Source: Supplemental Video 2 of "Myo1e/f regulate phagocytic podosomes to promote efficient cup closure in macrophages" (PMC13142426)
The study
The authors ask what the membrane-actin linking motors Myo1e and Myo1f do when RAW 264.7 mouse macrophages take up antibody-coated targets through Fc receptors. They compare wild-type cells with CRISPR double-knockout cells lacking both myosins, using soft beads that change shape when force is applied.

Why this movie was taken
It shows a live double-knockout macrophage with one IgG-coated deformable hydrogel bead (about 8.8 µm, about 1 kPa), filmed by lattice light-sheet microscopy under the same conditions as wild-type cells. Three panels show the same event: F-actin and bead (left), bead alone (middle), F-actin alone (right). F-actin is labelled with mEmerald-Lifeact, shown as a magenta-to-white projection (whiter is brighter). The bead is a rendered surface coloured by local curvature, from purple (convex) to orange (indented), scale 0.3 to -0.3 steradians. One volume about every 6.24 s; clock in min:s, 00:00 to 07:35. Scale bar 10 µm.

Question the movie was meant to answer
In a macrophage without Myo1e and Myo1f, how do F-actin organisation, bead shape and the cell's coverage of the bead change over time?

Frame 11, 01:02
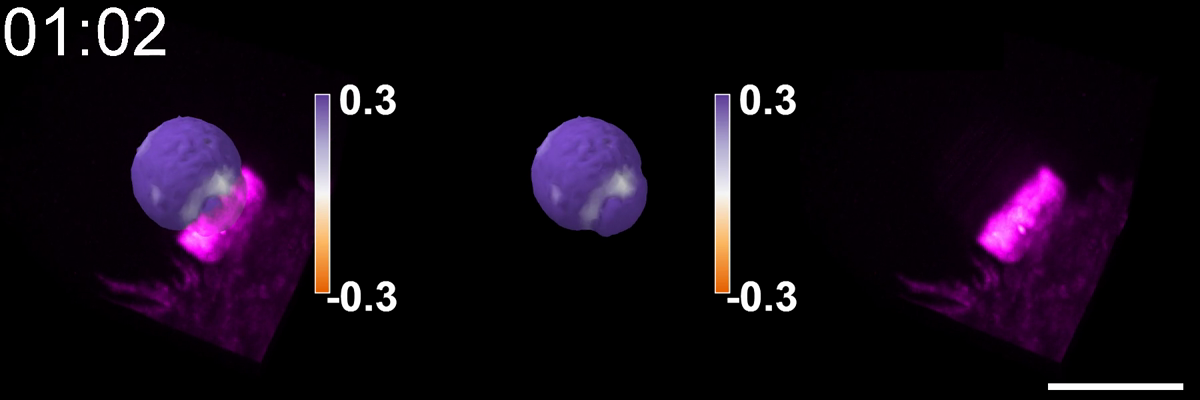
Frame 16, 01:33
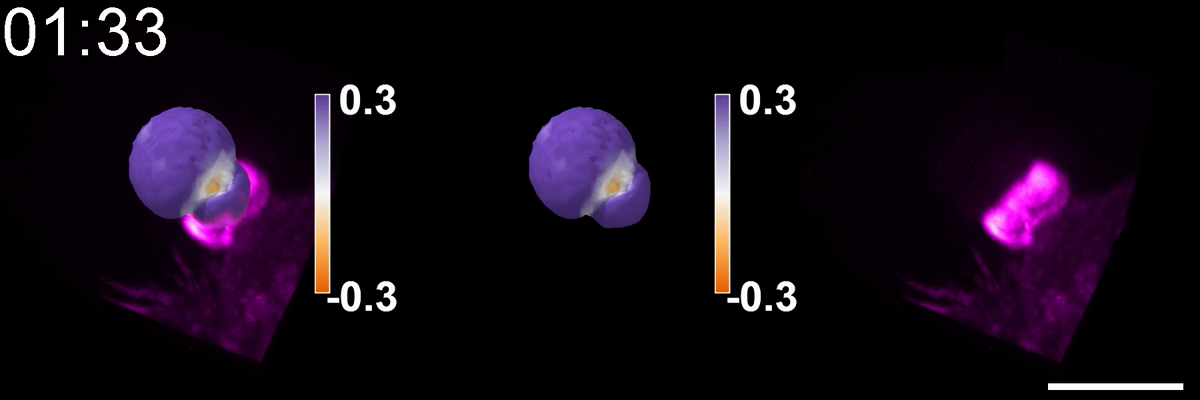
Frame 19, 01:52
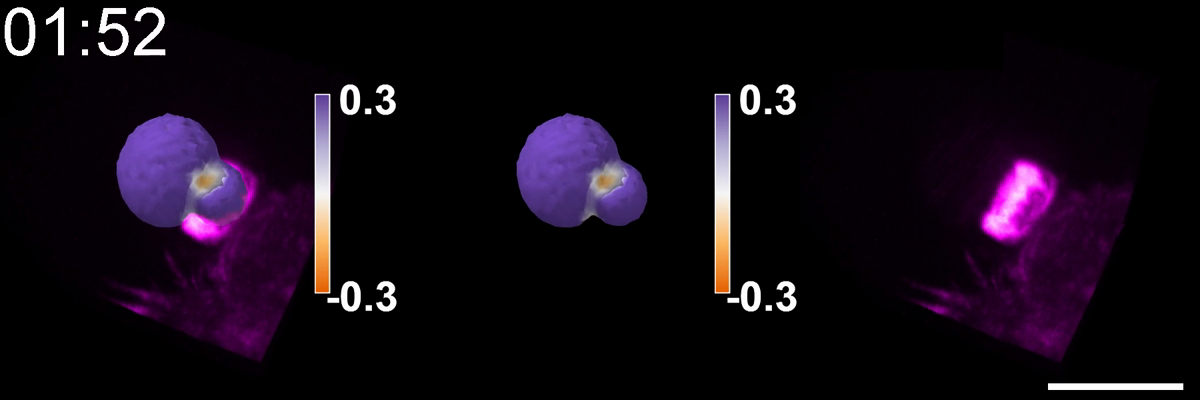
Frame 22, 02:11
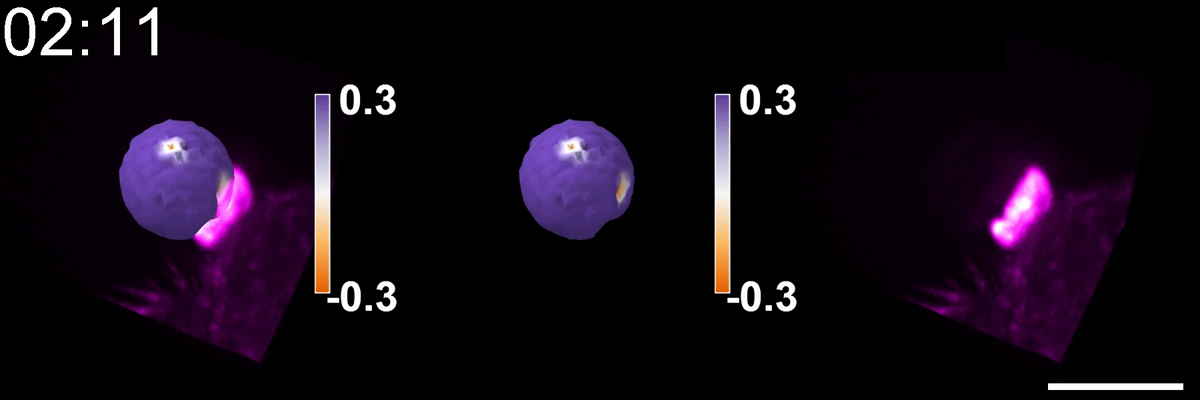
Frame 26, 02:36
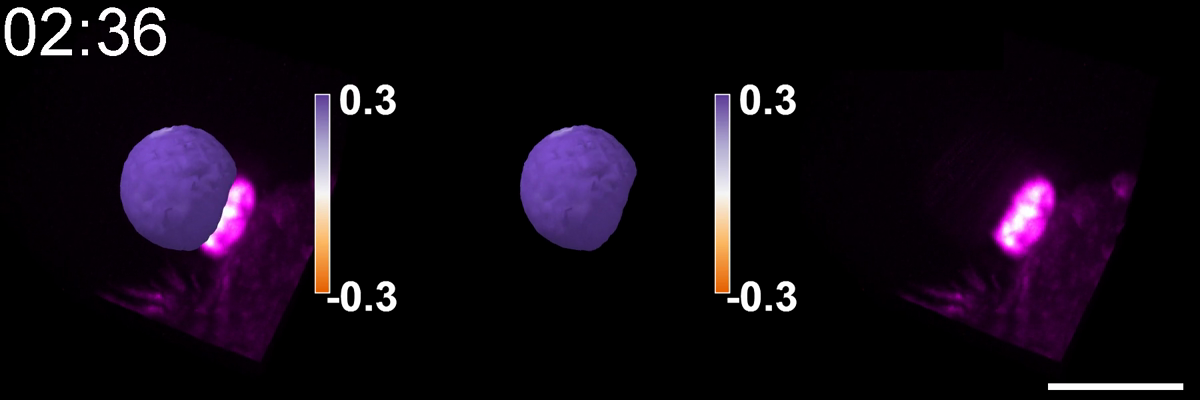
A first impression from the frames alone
The deepest visible indentation sits on a face with no F-actin seen in front of it. Through about 01:14 the overlay shows Lifeact lying over the held lobe. From 01:27 to 01:58 the lobe's visible face and the negative-curvature patch look bare, with F-actin only as an outer rim, yet the actin-only panel still shows a bright belt crossing this region. The bead surface therefore appears to hide most of the belt, which would put it on the far side. Inference: the visible dent may not be a site of direct actin pushing. It could be the compressed side of a gel gripped and bent from behind, so reading it as a uniform squeezing ring may be wrong. Actin just outside the neck or overlay depth sorting could also explain it.

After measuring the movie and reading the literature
A pinched bead's dent faces weak actin
In one pinch by one macrophage lacking two myosins, the bright actin belt lies at the sides and back of the soft bead's waist, while the dent facing the viewer has only weak or undetectable actin in front of it; whether weak actin still pulls there is untested.

The decisive tests, Lifeact mapped on the bead shell against curvature and views from behind, need the original volumes and could not be run. What follows concerns one pinch of one bead by one double-knockout macrophage.

Macrophages usually squeeze soft beads where rim actin is dense. Here the visible dent seemed to have no actin on it. The panels are exact copies, so subtracting bead-alone from the overlay isolates actin in front of the bead. Front actin covers about three quarters of the overlapping belt at the start, 0.15 at 01:33 and 0.04 at 01:58, while the actin-only panel keeps a bright belt there. Within the negative-curvature patch, the bright belt is in front in 0% of its pixels in four of six frames, 15% and 26% in the other two. Most of the bright belt is behind the bead.

'Bare' is too strong. The overlay keeps the brighter of bead and actin, so dim actin over a pale patch disappears. At 01:58 the dent core is dark enough to reveal Lifeact at about 82, against 32 for the cell body and a saturated 252 for the belt. Moments later, on release, a patch at the bead edge does have bright actin in front.

The display can show actin over dents. In Supplements 3 and 4 the bright belt is in front of the patch in 95-100% of such pixels in every scored frame, 9 each, although early in Supplement 3 much of the patch had no bright front actin. These movies do not repeat the finding: 0 of 2. Supplement 4 is dKO according to Fig. S3 but WT in its legend. Fixed dKO rings in Figs 6 and 8 look closed. So nothing here ties the uneven belt to loss of the myosins.

The paper's own map of this bead at 01:39 shows a low-radius band all round, among its darkest at the map edges, while bright actin fills the middle and fades there. This agrees with an uneven belt, but the map is small, one dark spot does lie under bright actin, and the camera's longitude is not given. The authors do not comment on it.

An open C-shaped clamp that dents the near side by bending is my leading reading, only slightly ahead of an uneven closed ring whose dim sector still pulls. The nearest work (PMC8585483) already reports uneven rings, dumbbells and popping, with dense actin at dents. What remains new is one counter-example in position, not a mechanism.

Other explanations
1. A complete but very uneven ring whose dim sector still pulls (0.35). For: weak Lifeact in the dent at f20; low-radius band at all longitudes; closed rings in the fixed dKO cells shown in Figs 6H-I and 8B, the latter with NM2 around the outside. Against: bright belt absent from the patch at f16-19. Pixels cannot separate it from the best reading; the difference is whether the dim sector bears load.

2. Rendering or depth artefact, such as a bead surface swollen by blur in the narrow neck, or a z-offset (0.15). For: max blend hides dim actin; a concave neck is where blur would bury a thin front layer. Against: front actin is seen earlier in this movie and over deep necks in Supplements 3 and 4; Fig. 5D also shows a dim sector, although it shares the same bead surface.

3. A local podosome-like push at the dent (0.05). For: the weak f20 spot. Against: no bright spot at f16-19, when the patch already existed.

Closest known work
Nearest: PMC8585483 (opened). RAW macrophages with soft IgG beads; inhomogeneous F-actin ring at the rim; high F-actin strongly correlated with inward deformation; dumbbells, nibbling, popping release. Same: uneven ring, dumbbell, release. Left as new: one pinch in which a strong visible dent faces the dim sector.

PMC3022777 (opened): Dictyostelium gathers actin at budded-yeast necks, stalls and releases or severs. Differs: pre-existing neck, strong actin there.

PMC6946705 (search result opening only): the microparticle force method.

PMC13142426 (source, opened): premature constricting ring in dKO; the unevenness is plotted, not discussed.

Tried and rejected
Plain transparency as the blend model: rejected. Panel misalignment: rejected. 'No F-actin': rejected at f20. A general failure of the rendering to show actin over dents: rejected. My first figure of 79-100% for Supplements 3 and 4 left out low frames and included neighbouring beads; a check replaces it, and the low early frames are now reported. The second constriction (05:24-05:50) is uninformative: front actin is nearly all hidden and no negative patch faces the viewer. Three searches found no direct match for one-sided constriction, which is a limited search.

